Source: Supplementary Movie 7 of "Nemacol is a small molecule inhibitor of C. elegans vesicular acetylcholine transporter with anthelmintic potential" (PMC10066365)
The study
The authors place the nematode Caenorhabditis elegans on agar containing small molecules from a nitrophenyl-piperazine family (called Nemacol), score how the worms hold their bodies and move, and look for the molecules' target and their possible use against parasitic nematodes.

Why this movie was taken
It is one of a set of example movies illustrating the behaviour categories used for scoring. It concerns a wild-type animal (young adults were used in the scoring assays) after 80 minutes on medium containing 60 µM Nemacol-1 and 1% DMSO, with a lawn of OP50 E. coli as food. The animal is touched with a platinum wire during the movie. Single-panel greyscale view through a stereomicroscope, with no fluorescent marker. More than one worm is in the field; the description refers to one animal and does not say which. Printed scale bar 100 µm. No clock is shown and the frame interval is not stated; many frames are duplicates.

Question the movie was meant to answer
What posture and movement does the animal on the compound show before and after being touched with the wire?

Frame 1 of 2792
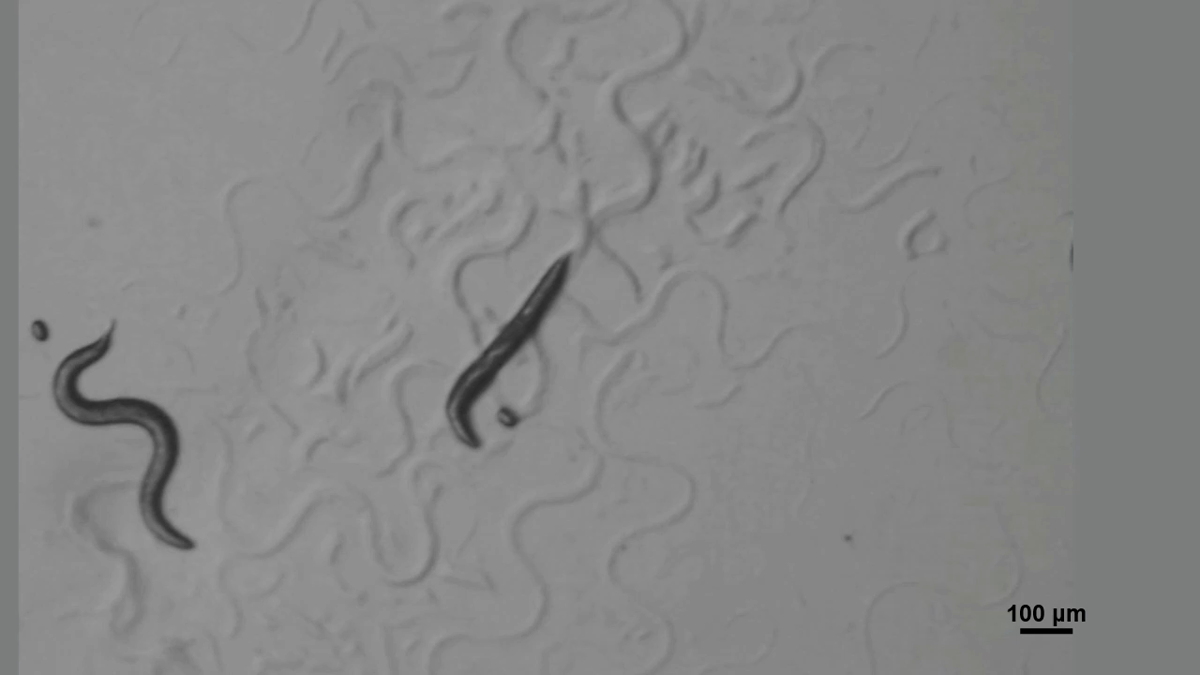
The system is the worm's motor circuit and the muscles it drives. Body-wall muscle runs in dorsal and ventral bands beneath a flexible cuticle. Cholinergic motor neurons excite muscle on one side, while GABAergic neurons, themselves driven by acetylcholine, relax the opposite side. Waves of alternating bending push the animal along on its side. Touch receptor neurons feed command interneurons that select forward or backward movement, so the platinum wire asks whether an animal on Nemacol-1 can still sense contact, engage this circuit and contract its muscles. A failure could lie at any of these steps, and posture helps separate them: limp paralysis, rigid contraction and coiling imply different faults.

Two worms are in view after 80 minutes on the compound. One holds the ordinary S-shaped bends, with dorsal and ventral muscle contracting alternately along its body. The other, near the centre, is about a third shorter but about as wide, hooked at one end and otherwise straight. Both its ends taper and a pale line, probably the gut, runs along its middle, so this is one unfolded body, either a smaller animal or a shortened one. Winding grooves in the lawn record earlier sinusoidal crawling, by unknown animals at unknown times. The small ovals beside the worms, about 45 µm long, are probably laid eggs. Neither movement nor touch response can be judged yet.

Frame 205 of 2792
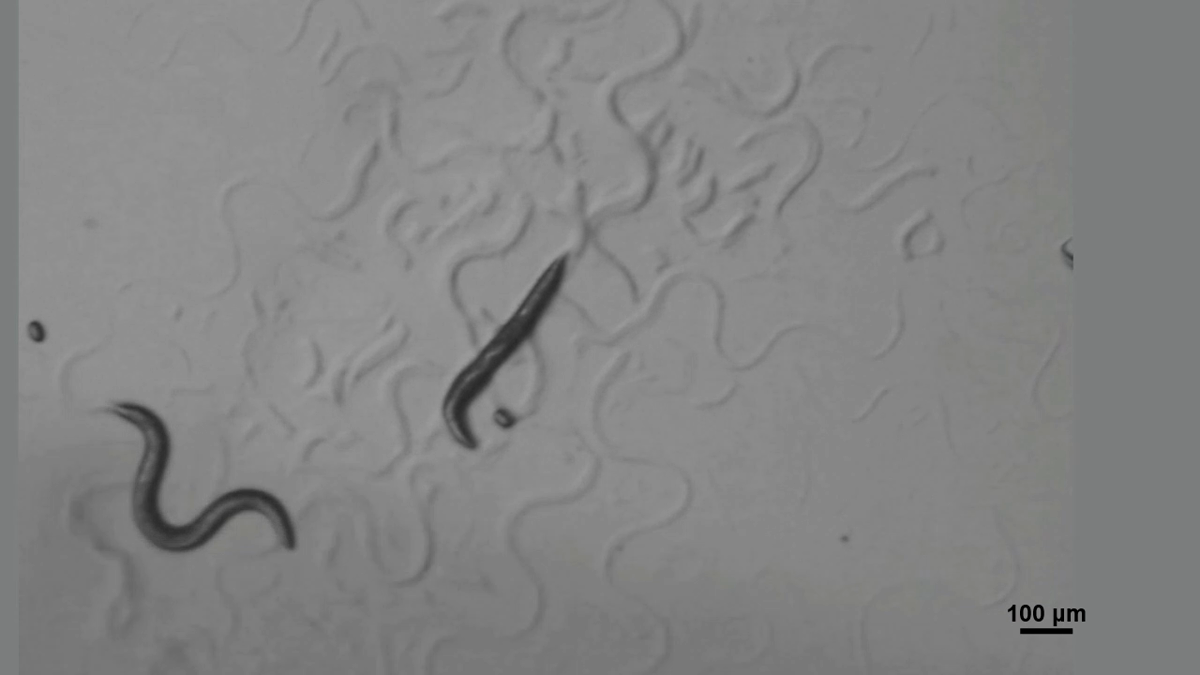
The outer worm is crawling forward, so its motor circuit is generating and propagating a full bending wave despite the compound. Its blunt head leads and its whip-like tail follows: the head swings one way, then the other, and each new bend stays nearly fixed on the lawn while the body threads through it, leaving a fresh groove behind the tail. In *C. elegans* generally, such forward waves run on B-type cholinergic motor neurons, with GABAergic neurons relaxing the opposite muscle and stretch feedback passing the bend rearward. Alternation between dorsal and ventral muscle therefore looks intact here.

The central worm has kept the same compact, hooked posture throughout, with no head sweep or travelling bend. Holding still could mean blocked motor output, sustained contraction or simply quiescence; only a touch can separate these. If both animals have had the same exposure, their sensitivity or state differs. A diffuse shadow now spreads near the crawling worm, possibly the approaching wire, but no contact is visible.

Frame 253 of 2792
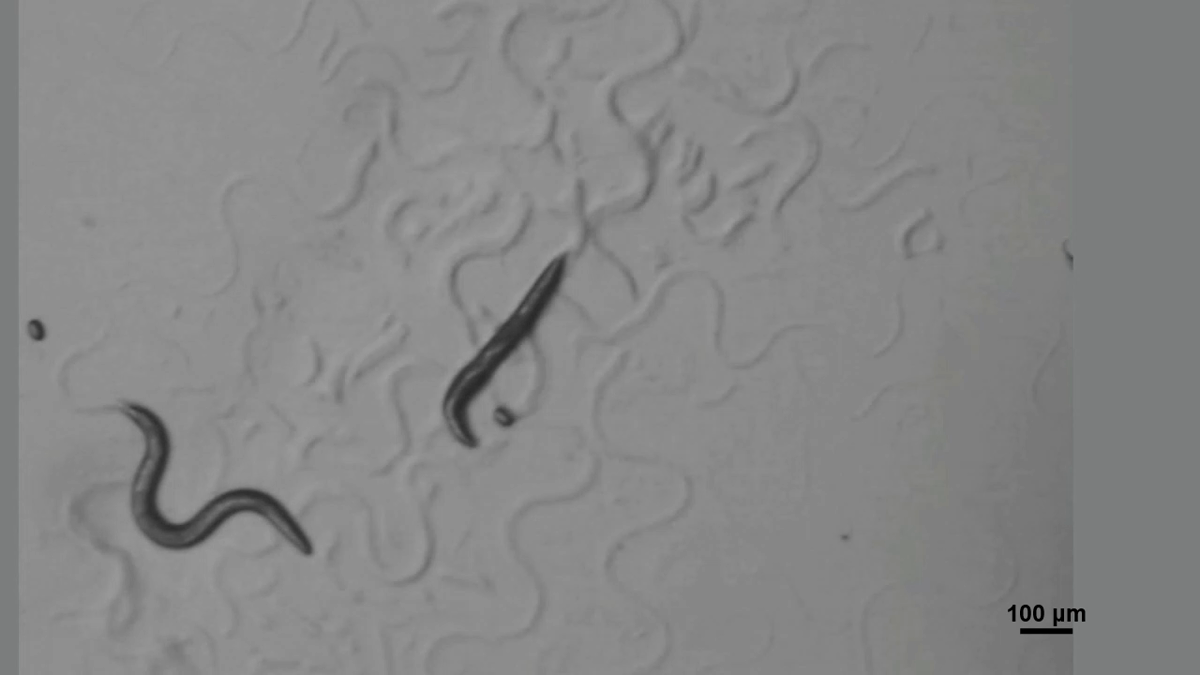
The outer worm keeps crawling forward, but only slowly: its head extends by a few tens of micrometres, well under a tenth of its body length. The head unbends from its downward hook into a straighter reach, which means the muscle on the inside of that bend is relaxing, probably as the opposite side takes over to start the next half-cycle. The bends behind it stay nearly fixed on the lawn while the tail draws in along its groove, so the wave is still passing backward along the body. A slow pace on food is ordinary in *C. elegans*, so it need not be a drug effect.

The central worm still shows no head movement or change in its hook. The large blurred shadow that briefly enters at the field's edge and withdraws is probably the wire held above the focal plane. Neither worm is visibly touched, so the central animal's stillness remains unprovoked and unexplained.

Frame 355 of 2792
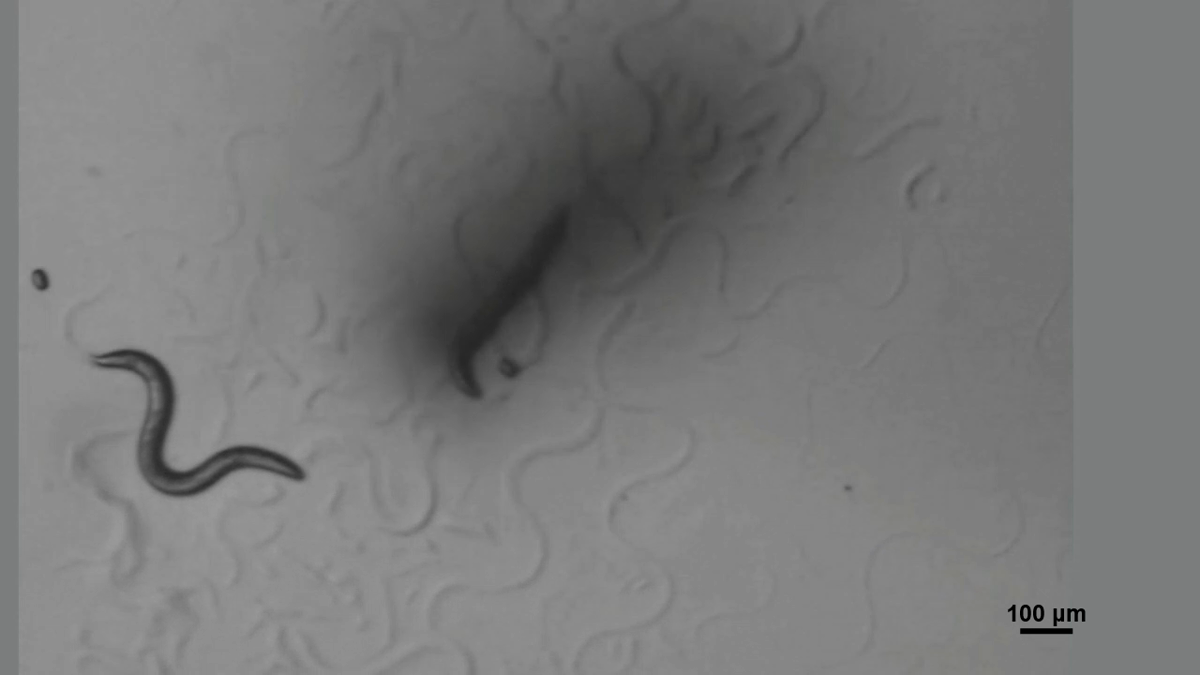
The outer worm ends its slow forward crawl and backs up briefly, so its circuit can still switch direction on the compound. Its head first creeps a little farther forward. Its tail then slides roughly 60 µm back along the groove behind it while the head draws back and bends to the other side, and the movement nearly stops. In *C. elegans* generally, AVA command interneurons driving A-type cholinergic motor neurons produce such backing (PMC5780044). It begins just as the wire's shadow returns to the edge of view, before the plate is shifted and with no visible contact. Vibration could trigger it through the touch receptor neurons, but a spontaneous reversal is equally possible.

The central worm does not respond as the wire hangs over it. Its apparent shift is the plate moving, since the egg beside it moves equally, and its straight body and hooked end are unchanged. The out-of-focus wire hides whether it has made contact, so this stillness cannot yet be called a failed touch response.

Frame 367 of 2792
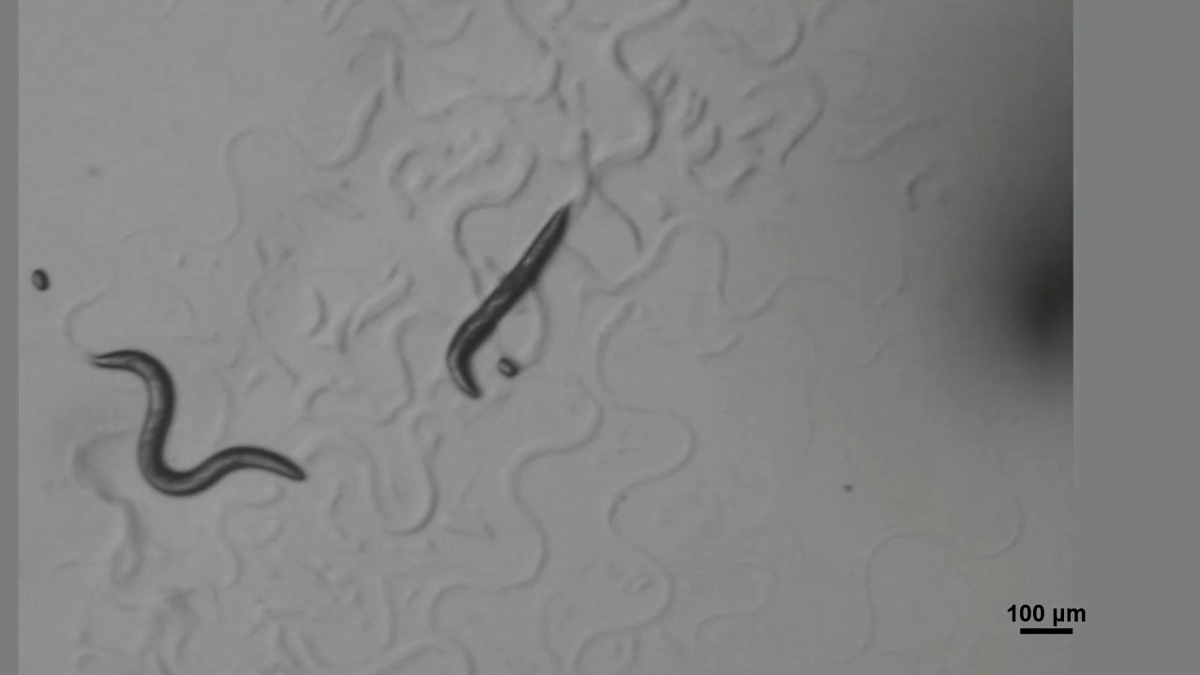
Neither worm moves over this short interval, so the wire passes over the central animal and withdraws without provoking a response. With the wire gone, the central worm has the same straight body, tapered end and hook, and it sits unchanged beside its egg. No bend or head withdrawal follows. The lawn next to it shows no new mark, so the wire probably stayed above the agar and the touch receptor neurons may never have been stimulated; this is still not a failed touch test.

The central worm spans only about 450 µm, against roughly 670 µm along the outer worm's curve, yet the two are about equally wide. It is therefore stout for its length. Shortening by sustained muscle contraction would do this, but a smaller, naturally stouter animal is not excluded.

The outer worm stays paused after its brief reversal, with its S-bends held. So short a stop is compatible with an ordinary pause on food and does not imply paralysis.

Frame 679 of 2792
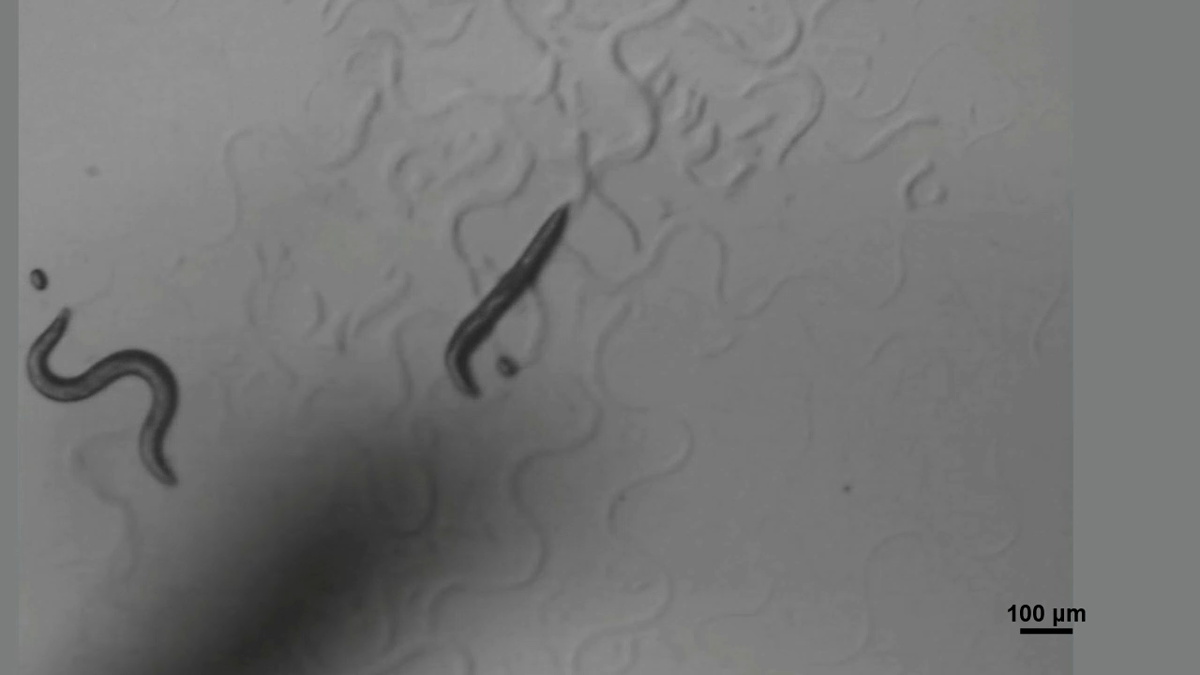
The outer worm resumes crawling and then makes a long reversal, so its circuit can drive sustained waves in both directions on the compound. Its head first bends ventrally or dorsally (the side cannot be told here) and reaches forward while the tail draws in. It then backs up by roughly 400 µm, more than half its body length. The tail leads and forms a fresh, deep bend beside the outlying egg, swinging wider than the old groove, while the head is pulled back through the curves behind it. The tail muscle is therefore actively starting bends, probably under A-type motor neuron drive, and the body is not merely recoiling.

The wire hovers at the edge early on but has left the view before this backing begins; it grazes the edge faintly partway through and returns fully only at the end. A spontaneous reversal is therefore likelier than a touch response, and the earlier, shorter reversal need not have been touch-driven either.

The central worm keeps its hook and straight body throughout, still without a visible touch.

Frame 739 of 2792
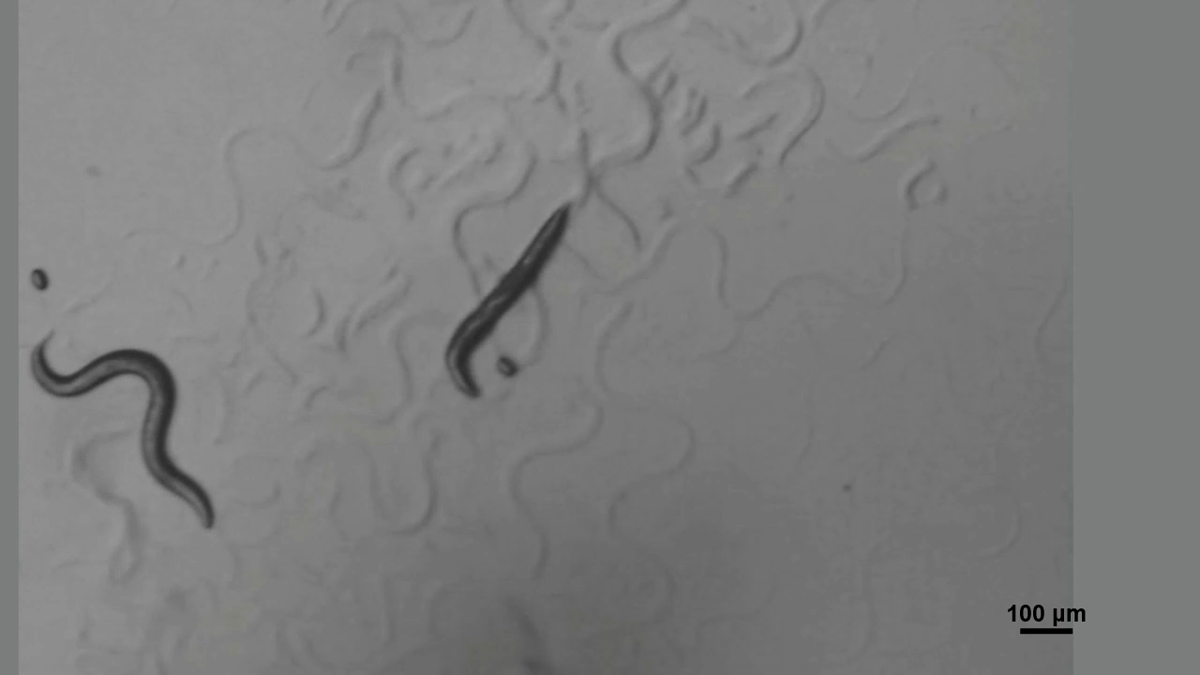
The outer worm has switched from backing to forward crawling, so its circuit can end a reversal and restart the head-led wave on Nemacol-1. The head advances about 110 µm at a slow, fairly even pace while the tail slides out of the deep bend beside its egg, and the middle bends stay nearly fixed on the lawn. In *C. elegans* generally, this switch shifts drive from A-type to B-type motor neurons.

The head bends out to the side before straightening, so it takes a new path away from the groove it had just backed out of. Reversals commonly let a worm change heading in this way. The wire appears as the forward run begins but never visibly reaches this animal, so a touch response is not shown.

The central worm keeps its hooked posture with no head movement while the wire lingers beside it. No contact is visible, so its touch response remains untested.

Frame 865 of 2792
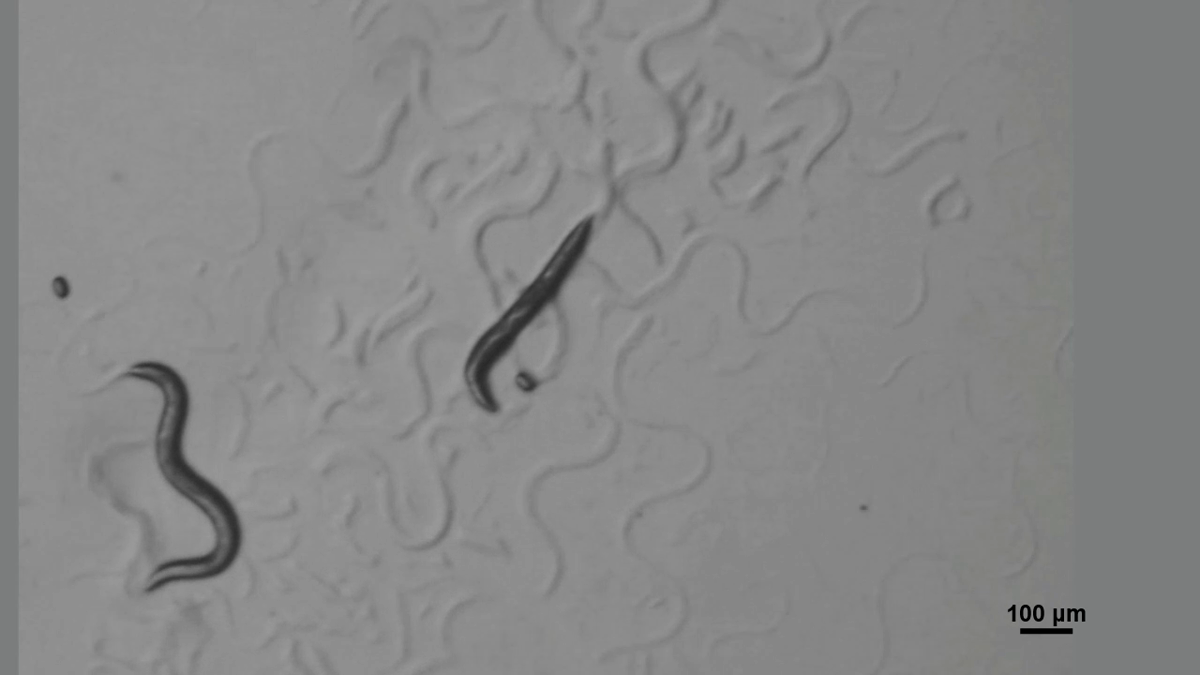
The outer worm keeps crawling forward and completes the next head bend, so its circuit alternates contraction between the two sides on Nemacol-1. Its head advances roughly 200 µm, nearly a third of its body length, at a fairly even pace. It first curls sharply to one side, then reaches forward from that curve. The neck behind is drawn into the same deep bend, while the tail slides out of its hook by a similar distance. The body is thus moving as one wave. Such sharp, smooth curvature needs one side to contract as the other relaxes, which argues against general flaccidity or rigidity in this animal.

The turn brings its head back toward the old groove, so the new heading noted earlier was the first swing of a curving path, not a lasting departure.

The wire's shadow clears without visible contact. The central worm keeps its length, hook and place beside its egg, so its stillness outlasts the wire's visit and its touch response remains untested.

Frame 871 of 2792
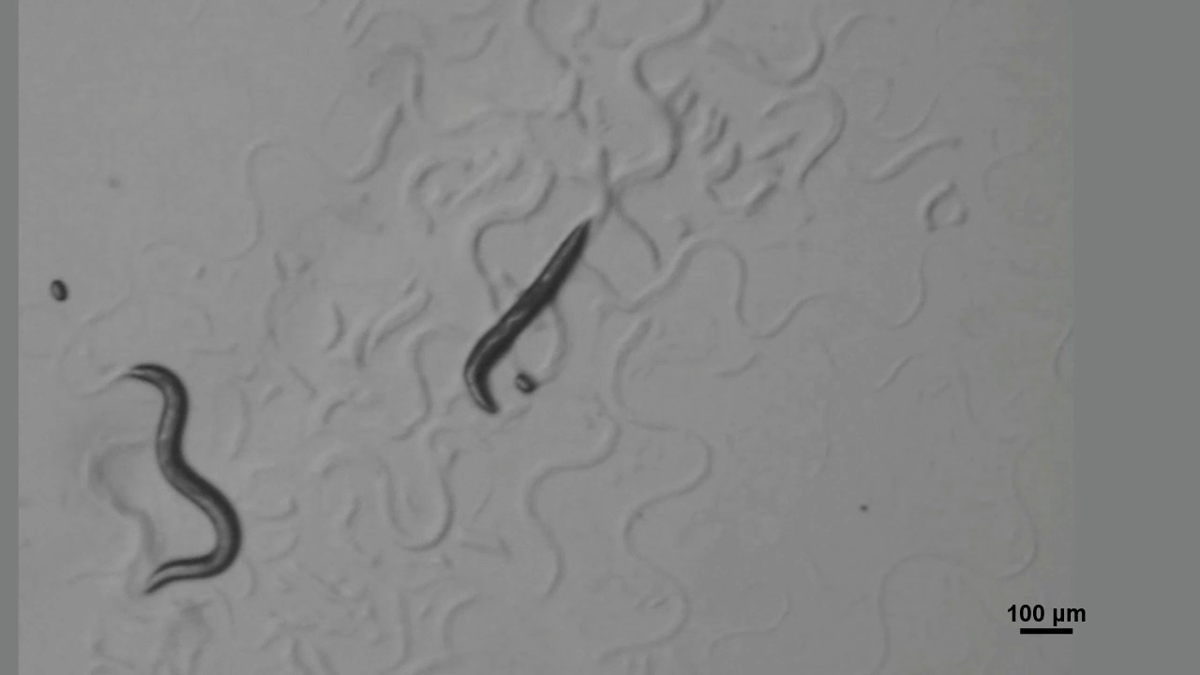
Neither worm makes a detectable movement of its own over these few frames. The central worm's tapered end shifts by roughly 10 µm, but the crossing grooves just beyond it shift the same way, so its muscles are not bending or shortening it. Its hook, straight trunk and pale line are unchanged.

The shift is larger beyond the tapered end and almost absent on the hooked side, yet the agar is probably not flexing. The plate has just been moved, and the lawn on the hooked side had already completed the larger part of that movement; the rest of the image now catches up to the same total, which points to a lag in the recording. The central worm shows no response to the plate movement, but too little time has passed to call this insensitivity.

The outer worm holds its S-bends, with head and tail in place. The interval is too brief to tell a pause from its slow forward crawl.

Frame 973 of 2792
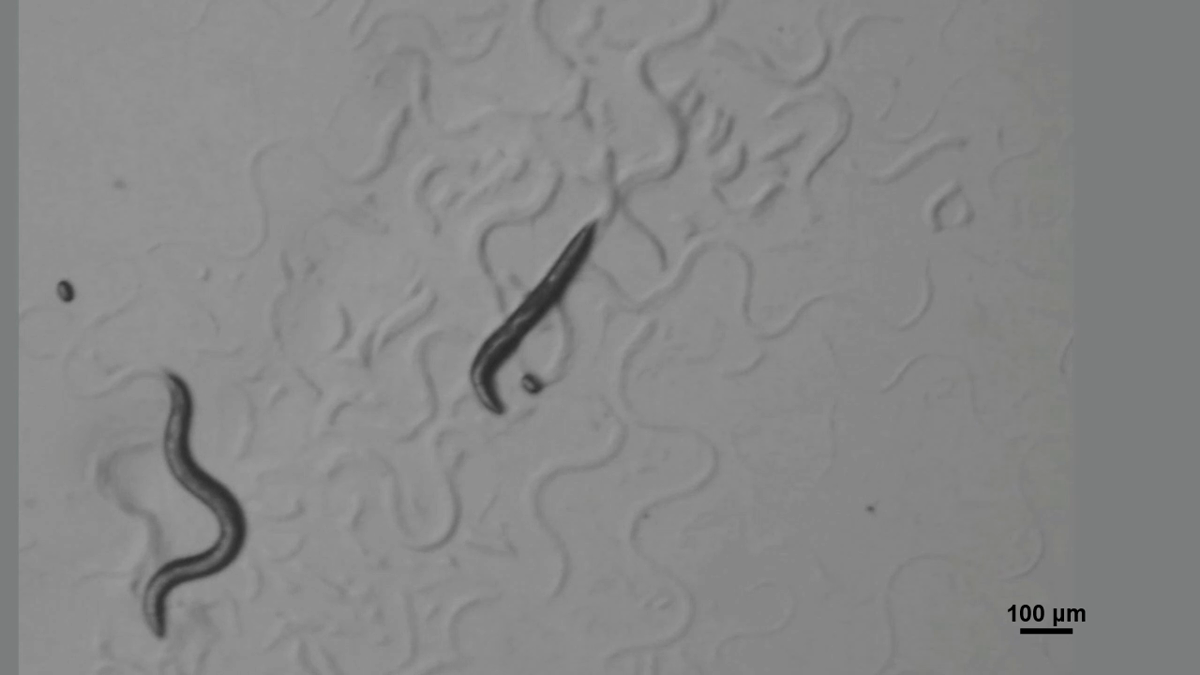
The outer worm continues its forward wave on Nemacol-1 and starts the next half-cycle. Its head first reaches a little along the old curve, then bends the other way and points away from the old groove. Near the head, muscle on one side is therefore taking over contraction as the opposite side relaxes. The head gains roughly 90 µm, while the tail is drawn out of its hook by a similar distance and straightens into the track. The large middle bend stays nearly fixed on the lawn, as expected if the body is threading through its own curves. Progress is slower than in the last head bend, but ordinary pace variation on food could explain that.

The central worm keeps its hook and length, shifting only together with its egg and the grooves as the plate or camera jitters by about 10 µm. The wire is absent, so its stillness remains untested by touch.

